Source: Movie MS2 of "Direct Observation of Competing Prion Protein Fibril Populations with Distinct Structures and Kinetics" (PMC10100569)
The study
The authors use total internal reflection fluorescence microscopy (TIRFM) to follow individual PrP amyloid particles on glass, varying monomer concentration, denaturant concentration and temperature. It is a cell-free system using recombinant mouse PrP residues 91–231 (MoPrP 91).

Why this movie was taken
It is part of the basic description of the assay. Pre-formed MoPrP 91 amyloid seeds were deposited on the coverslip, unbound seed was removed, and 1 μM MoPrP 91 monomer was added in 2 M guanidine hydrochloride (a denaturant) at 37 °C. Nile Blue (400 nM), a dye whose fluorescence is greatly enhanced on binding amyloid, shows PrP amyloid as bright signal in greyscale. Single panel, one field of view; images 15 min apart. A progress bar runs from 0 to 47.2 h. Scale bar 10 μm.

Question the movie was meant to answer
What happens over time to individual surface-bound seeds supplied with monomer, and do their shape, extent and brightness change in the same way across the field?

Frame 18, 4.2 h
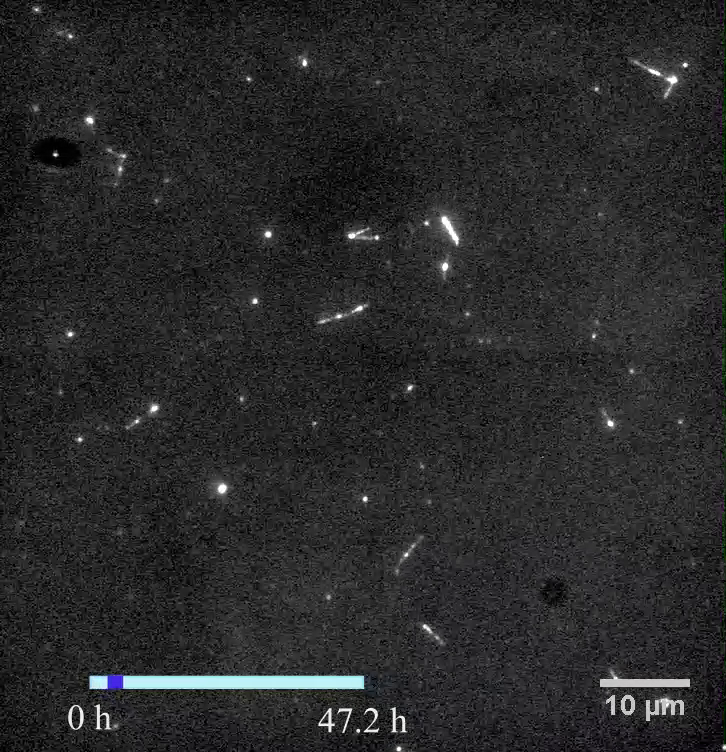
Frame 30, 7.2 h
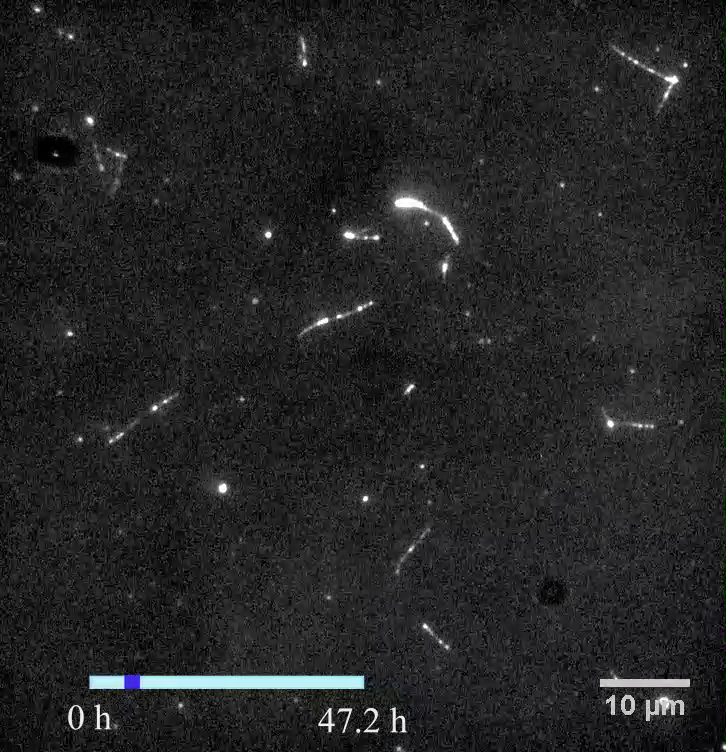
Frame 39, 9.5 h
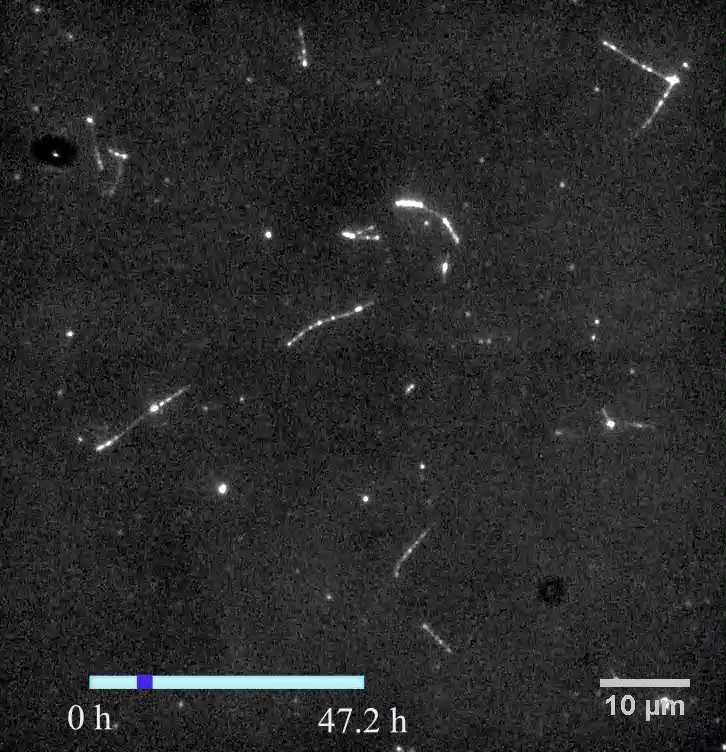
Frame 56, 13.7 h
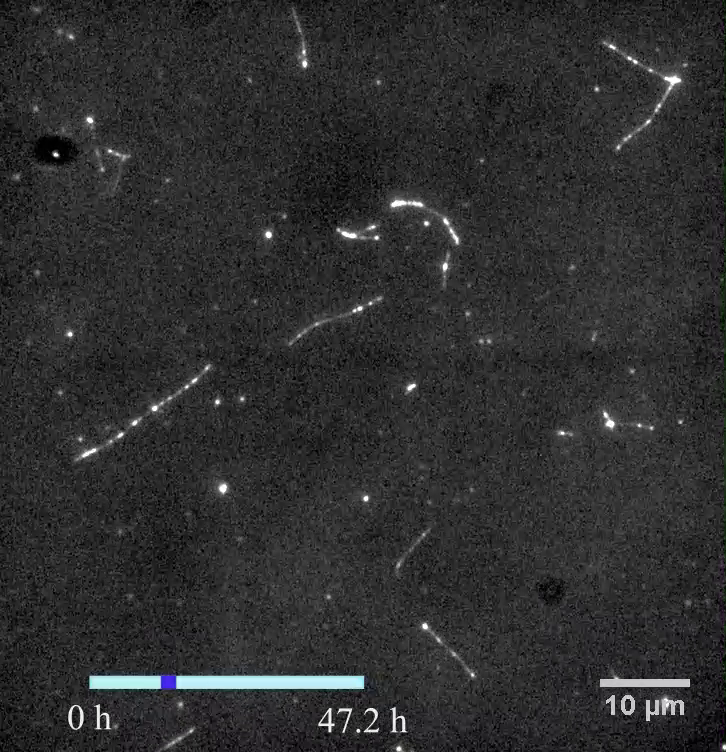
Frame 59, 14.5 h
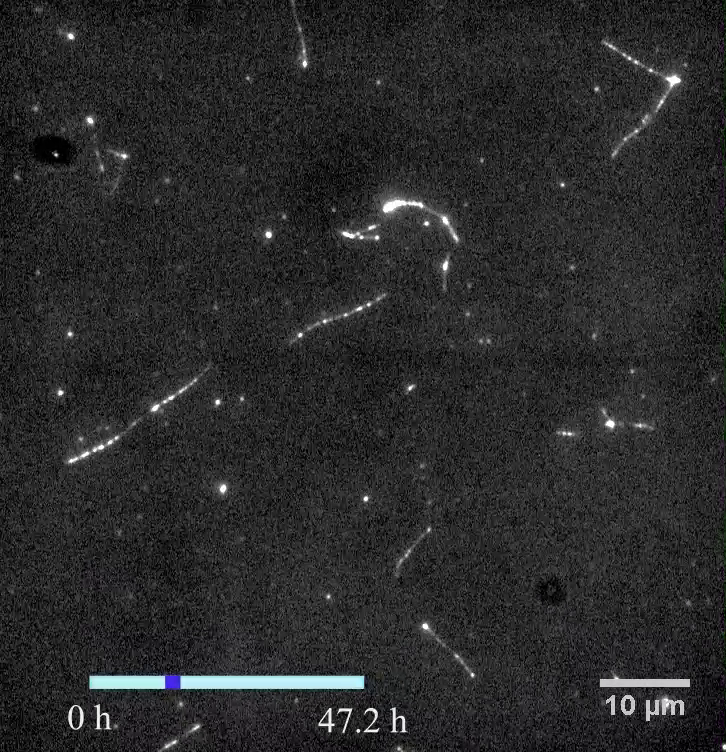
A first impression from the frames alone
Brightness follows segment age: new bundle segments are thick and bright, and older ones fade to thin beaded fibril. Seen: the first rod is very bright at 4 h but thin and dim by about 20 h. The head is brightest near 7 h and again near 16 h, then the bright zone passes to the newest end at 22–26 h, and by 47 h most of the arc is broken into beads. The course is kept and the ends do not retract. The old segments come to look like ordinary thin fibrils in the same field. Inference: a newly deposited high-dye state may relax, either by losing side-attached strands, maturing to a form that binds less Nile Blue, or changing contact with the glass. Bleaching alone fits poorly because a middle stretch brightens again at about 26 and 29–30 h.

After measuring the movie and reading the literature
Thick prion bundles arrive bright, then fade
In all three thick prion assemblies measured in two movies, most stretches that arrive bright lose signal over 10-30 hours without shrinking, but 3 of 9 stretches in the main assembly were dim from the start and one bright knot barely faded, so age alone does not set brightness, and the cause of the fading was not tested.

The cause of the fading cannot be tested on these files: light dose, dye and protein mass were not varied or measured. What can be tested is the pattern, and it holds only in part.

Nine stretches of the thick assembly were followed along its course. Six arrive bright, and five of those six drop to 25-65% of their starting signal within 20 h, without retracting; the sixth, a knot formed at 15 h, keeps over 70% but is clipped white. Three stretches are dim from arrival. At fixed times older positions are dimmer (rho -0.58 to -0.83), yet between 25 and 47 h the rates do not follow age: half-lives run from 15.5 h to over 150 h, with one thin fibril in between at 32-35 h. So 'brightness follows age' is a tendency, not a rule.

Growth is partly in jumps: four exceed 9 px between frames, the size the authors exclude because such material may have grown in solution. Other advances are gradual. Age here means time since arrival at the glass. New bright stretches are also broad, all six narrowing to 1.6-2.0 px sigma, which clipping and out-of-focus light can explain at least in part.

The re-brightening used against bleaching occurs in one of nine stretches, a bridge between two bright parts. It switches on and off within single frames while its course stays put, as a suspended span touching the glass would. It says nothing about bleaching elsewhere.

In the sister movie both thick assemblies measured fade too: five of six anchored stretches fall to about half or less. One is labelled helical by the authors, which makes that the likely identity of the main assembly; it is unlabelled, so this is inference. A bright arm that arrives late in the main movie and the type I fibril were not measured.

Bleaching, light damage or dye loss may be the main contributor: the one thin fibril measured also loses about half its signal in 40 h. Spots stay level on average, with wide scatter, and rates are unequal, so one global cause is doubtful. Settling of a loose coil, strand loss or altered dye binding remain open.

The paper describes helical fibrils and their detachment. Figure 4E/F shows one dimming behind its tip, but the text passages read discuss only its change of type. Figures 2, 5 and 7 were not opened. What is left as new is a modest measurement: in three assemblies, brightness depends on when it is read.

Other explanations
Probabilities are for each rival as the whole explanation; they overlap with the mixture above.
1. Lamp, exposure or display drift, about 5%. Against: spot medians and fading that starts at each arrival time.
2. Photobleaching alone, about 20%. For: dose equals age at fixed intervals, so nothing here excludes it, and re-brightening of a dim-born bridge is not evidence against it. Against: knot, unequal rates, spots, exchangeable dye (the last is inference).
3. Loss of side strands, about 12%. No strand is seen leaving; sub-resolution loss is untested.
4. Maturation to a lower-dye form, about 10%. Untested; along the one thin fibril measured, new and old parts are similar in late frames, which counts against a general PrP effect.
5. Contact with or height above the glass: about 65% for link 2 (on/off with course unchanged), about 10% for the smooth fade. Link 2's on level fell from about 1240 to about 750 between 30 and 45.5 h though mostly off; weak, since contact may be partial.
6. Separate fibrils landing on an older one, about 15% for some jumps. Against: one continuous arc.

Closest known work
Nearest paper opened: PMC10100569, the source. Same: helical fibrils, detachment, jumps treated as possible solution growth, and dimming behind the tip visible in Figure 4E/F. Left as new: only the measurement of the fade, its unequal rates, and the on/off bridge, in 3 assemblies.
PMC10847148 (opened, passages): Aβ42 fibrils thicken with age while ThT signal stays at plateau; no dye decay along a fibril.
Seen only as search openings, not opened: PMC10884809 (ThT lifetime and lysozyme fibril maturation), PMC9392779 (insulin spherulites by dye binding and photobleaching), PMC5624930 (ThT photostability on insulin fibrils).
Eight searches returned no report of age-ordered fading along one amyloid assembly; open literature only.

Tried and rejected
First MS1 path was misplaced and empty; redrawn and checked against a maximum projection. First spot control included overlay pixels; repeated without them, but it still holds noise peaks and fibril beads. Thin-fibril rates come from two halves of one fibril; the script stopped at the next path. Claim that the old parts fade two to three times faster than thin fibrils was narrowed: true of whole-life fits for rod, head and middle, not of the shared late window. True starting intensity and width cannot be recovered from clipped video.

